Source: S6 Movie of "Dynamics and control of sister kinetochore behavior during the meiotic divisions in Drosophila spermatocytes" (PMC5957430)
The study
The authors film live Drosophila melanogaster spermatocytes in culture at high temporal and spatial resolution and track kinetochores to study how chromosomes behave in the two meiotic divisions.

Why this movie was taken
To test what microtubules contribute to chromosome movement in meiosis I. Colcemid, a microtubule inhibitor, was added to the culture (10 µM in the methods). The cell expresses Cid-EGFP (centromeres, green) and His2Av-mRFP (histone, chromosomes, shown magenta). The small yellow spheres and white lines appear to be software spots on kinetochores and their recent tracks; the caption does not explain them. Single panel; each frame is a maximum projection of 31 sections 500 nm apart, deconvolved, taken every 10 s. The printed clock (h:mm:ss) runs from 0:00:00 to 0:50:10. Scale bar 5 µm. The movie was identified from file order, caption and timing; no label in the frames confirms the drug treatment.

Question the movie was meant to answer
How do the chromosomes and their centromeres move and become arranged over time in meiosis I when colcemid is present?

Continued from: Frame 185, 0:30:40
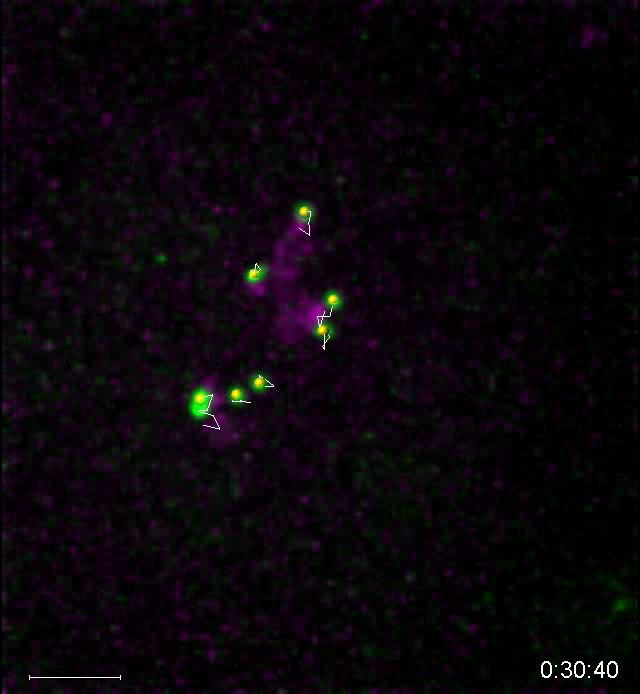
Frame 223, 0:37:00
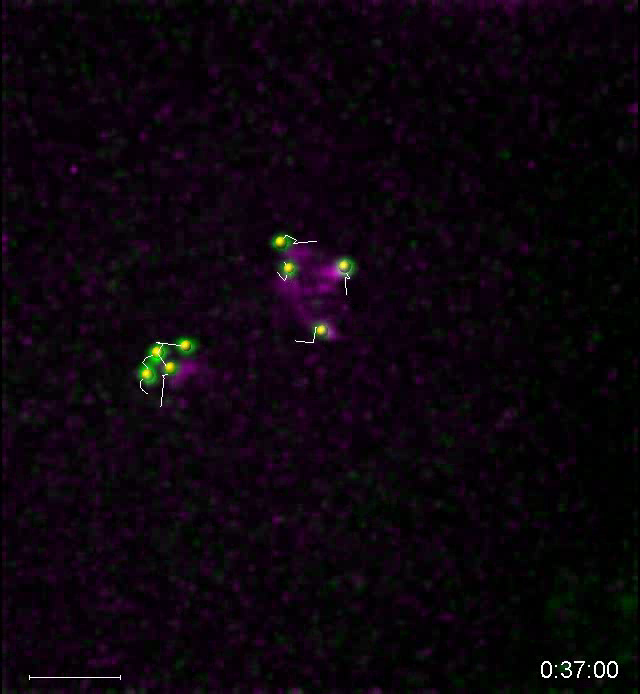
The two upper bivalents now lie side by side around shared chromatin, briefly resembling a small bioriented set, but they cannot hold that arrangement. The dimmer, probably the earlier "middle" one, reopens its centromeres from about 1.7 to 3 µm, mostly in the first minute. From about 32:00 to 33:00 the two centromere axes are almost parallel, 3-4 µm apart, with His2Av-dense chromatin between the ends. They diverge by some 25-50° around 34:00-35:00, realign at 35:20-36:00, then lose their order. Meanwhile both axes turn the same way by roughly 70°, so the two bivalents may be stuck or packed and rotating together. Residual microtubules might also produce such transient opposition, but a spindle axis would be expected to stay put.

The lower four bunch into a ring. The dimmer pair moves about 4 µm away from the brighter one by 36:00, then rejoins it within a minute, so this was an excursion, not homolog separation. The lower group ends nearly 4 µm from its starting place, while the upper two show little net displacement, which uniform drift cannot explain.

With partners matched by Cid brightness, spacing stays below about 4.5 µm, so homologs apparently remain linked. Relative motion of the upper centromeres has slackened since the first half hour. The final pairing of the upper four is ambiguous, and no common plate forms.

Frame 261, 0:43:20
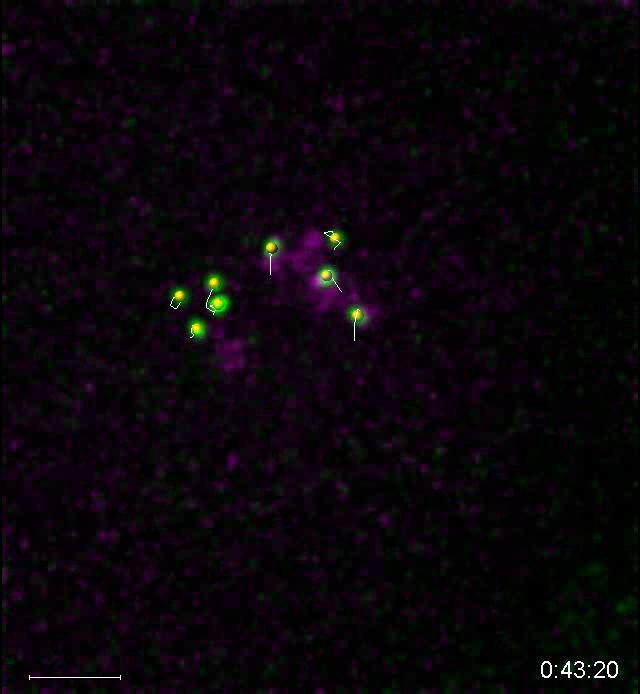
The bivalents keep turning as linked units, though more slowly than in the first half hour: the upper centromeres now typically shift about 0.3 µm relative to one another per 10 s, roughly half the step at 10-15 min. The pairing of the upper four now seems settled by position and Cid brightness. One pair stays 2.7-3.8 µm apart from 38:00 onward, with His2Av-dense chromatin between or below it. Its axis swings about 40° between 39:10 and 41:00, then back over the next two minutes. The other pair stays 2.5-4.0 µm apart along its own chromatin and turns about 35° in the last minute. Such limited spacing suggests that homolog linkage holds, but the two axes never settle parallel, so stable biorientation on a shared spindle is unlikely.

The lower group travels nearly 4 µm, fastest around 40:10-41:10, while the upper group shifts only about 1 µm net, so drift alone cannot explain it. The lower group's centromeres bunch and spread but all face away from their visible chromatin, which trails below. Residual microtubules pulling toward one side could do this; so could cytoplasmic flow. Its exact pairing remains ambiguous. No plate or anaphase separation appears.

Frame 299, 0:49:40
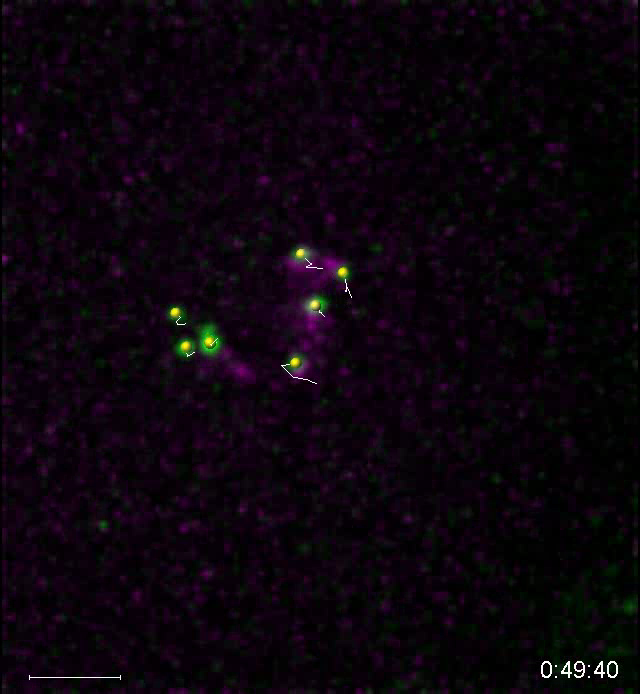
Some 47 minutes after the nucleus began losing its free histone, the bivalents still turn without order, though slowly. One upper bivalent turns by about 60-70° after 44:20. Its centromeres open from 2.4 to about 3.9 µm by 48:40, then close to 3.3 µm, with His2Av-dense chromatin between them. The other, which I had called steady, narrows from 3.5 to about 0.5 µm by 46:00-46:50 and reopens to 2.5 µm. Tilting out of plane would explain this, as would lost tension; lasting biorientation would not.

The four upper centromeres briefly form a row around 46:30-47:40, where members of the two pairs pass within about 1 µm. I match partners afterwards by Cid brightness. Matching by position alone would stretch one pair to about 5.5 µm, so homolog separation is unlikely but not strictly excluded. The row breaks up rather than becoming a plate.

The lower centromeres keep facing away from their chromatin, with two overlapping at the end. Upper and lower groups both shift about 2 µm the same way, probably drift. No anaphase is visible. In an untreated spermatocyte from the same study, homologs part about 26 minutes after the histone loss, so this cell is well overdue. A spindle checkpoint held active by unattached kinetochores is plausible but untested here.

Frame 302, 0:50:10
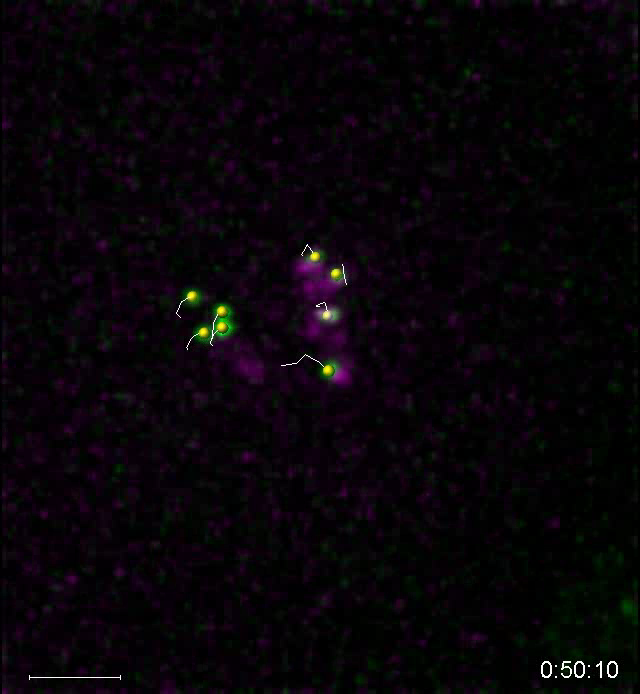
The movie ends with all four bivalents still being moved about in meiosis I. In these last 30 s, one upper bivalent turns by about 20° as its lower centromere travels nearly 2 µm and its partner less than 1 µm, yet their spacing stays near 3.0-3.3 µm. That is a linked unit pivoting. The other pair narrows from 2.5 to 1.5 µm, mostly in the final 10 s, too brief to tell tilting from lost tension.

The lower centromeres move together by just over 1 µm while their visible chromatin barely shifts, so drift alone does not fit; weak kinetochore pulling or tilting could. The overlapping two resolve again, restoring eight Cid-EGFP centromeres, so paired sisters apparently still act as one.

Over 50 min the nucleus lost its free histone, chromosomes condensed and homologs apparently stayed linked, but no lasting biorientation, plate or anaphase appeared. Untreated spermatocytes integrate their bivalents into a compact plate and then split them [PMC6538143]; in one from this study that took about 26 min after histone loss. The difference fits a need for intact microtubules to organize and separate the bivalents. The remaining, weakened motion could come from residual microtubules, actin or flow; without a microtubule marker its source stays open.

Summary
In *Drosophila* spermatocytes, conjunction proteins link homologs into four bivalents. Spindle microtubules normally pull their kinetochores toward opposite poles. This cell begins in apparent late prophase, with diffuse His2Av and widely separated centromere groups. Between about 1 and 3 min the nucleus loses roughly half of its free histone and its outline while its neighbour keeps both, so the envelope probably becomes permeable then, though it is not labelled. By 3:40 dense chromatin marks the bivalents.

The bivalents then turn independently. The liveliest motion comes at 10-15 min, when one bivalent turns about 220° in 100 s. At 17:40-18:30 most centromeres face the same side. Two bivalents press together at 27:30-27:50; from 32:00 to 36:00 their axes run roughly parallel at times and rotate together, then lose that order. Relative motion of the upper centromeres falls by about half after 30 min.

Partners matched by position and Cid brightness are up to 5.8 µm apart near 2:00 and mostly below 4.5 µm after 20 min, so homologs apparently stay linked; two close encounters leave some doubt. Eight Cid spots fit sister centromeres still acting as one. No plate, lasting biorientation or anaphase follows. Yet the centromeres gather: their projected span rises from 15 to about 18 µm by 3:40, then falls to 15 at 17:00, 12 at 30:40 and 8.5 at 50:10.

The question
Partly answered. With colcemid reported present, chromosomes condense, and bivalents pivot, shift and slowly gather, but their centromeres never settle into stable opposition across a common plate. The frames at 3:40, 17:00, 30:40 and 50:10 show changing orientations and the shrinking group; 15:00 shows the liveliest motion, and 32:50-37:00 the loss of a brief parallel order.

An untreated spermatocyte from the same study packs its centromeres into about 8 µm within some 13 min of histone loss and separates homologs after about 26 min. Rapid saltatory movements leading to a compact plate are the normal course [PMC6538143]. This cell shows neither plate nor separation about 48 min after histone loss, which fits a need for intact microtubules in biorientation and anaphase. It does not show that all microtubules are gone or what moves the chromosomes. The comparison is with one cell carrying another kinetochore marker, drug timing is unconfirmed, and projection hides motion in depth.

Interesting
1. Bivalents gather without aligning. The untreated cell gathers too, but several times faster, so microtubules may speed a convergence that can proceed slowly without a full spindle. Residual microtubules, actin, cytoplasmic flow or collapse of nuclear space could drive it. I am fairly sure of the gathering in projection, unsure of its cause. Three-dimensional tracking with tubulin and membrane markers, with and without actin inhibitors, would test it.

2. Centromeres sometimes share one facing, with chromatin behind (17:40-18:30; the lower group at 43:20-50:10). This could be weak one-sided pulling by residual microtubules, or contact with a boundary. Confidence is fairly high for the pattern at 18:30, low for pulling. Imaging centrosomes and microtubules, or raising the dose, could separate these.

3. Motion dies down although nothing has aligned. The upper centromeres' typical relative step per 10 s falls from about 0.7 µm at 10-15 min to 0.3 µm at the end. In the untreated cell motion also calms, but when a plate has formed. Here residual microtubules may be disappearing, or crowded bivalents may hinder each other; light damage is another possibility. I am fairly sure of the slowing, unsure of its cause. Drug washout, or filming at lower light, would help decide.

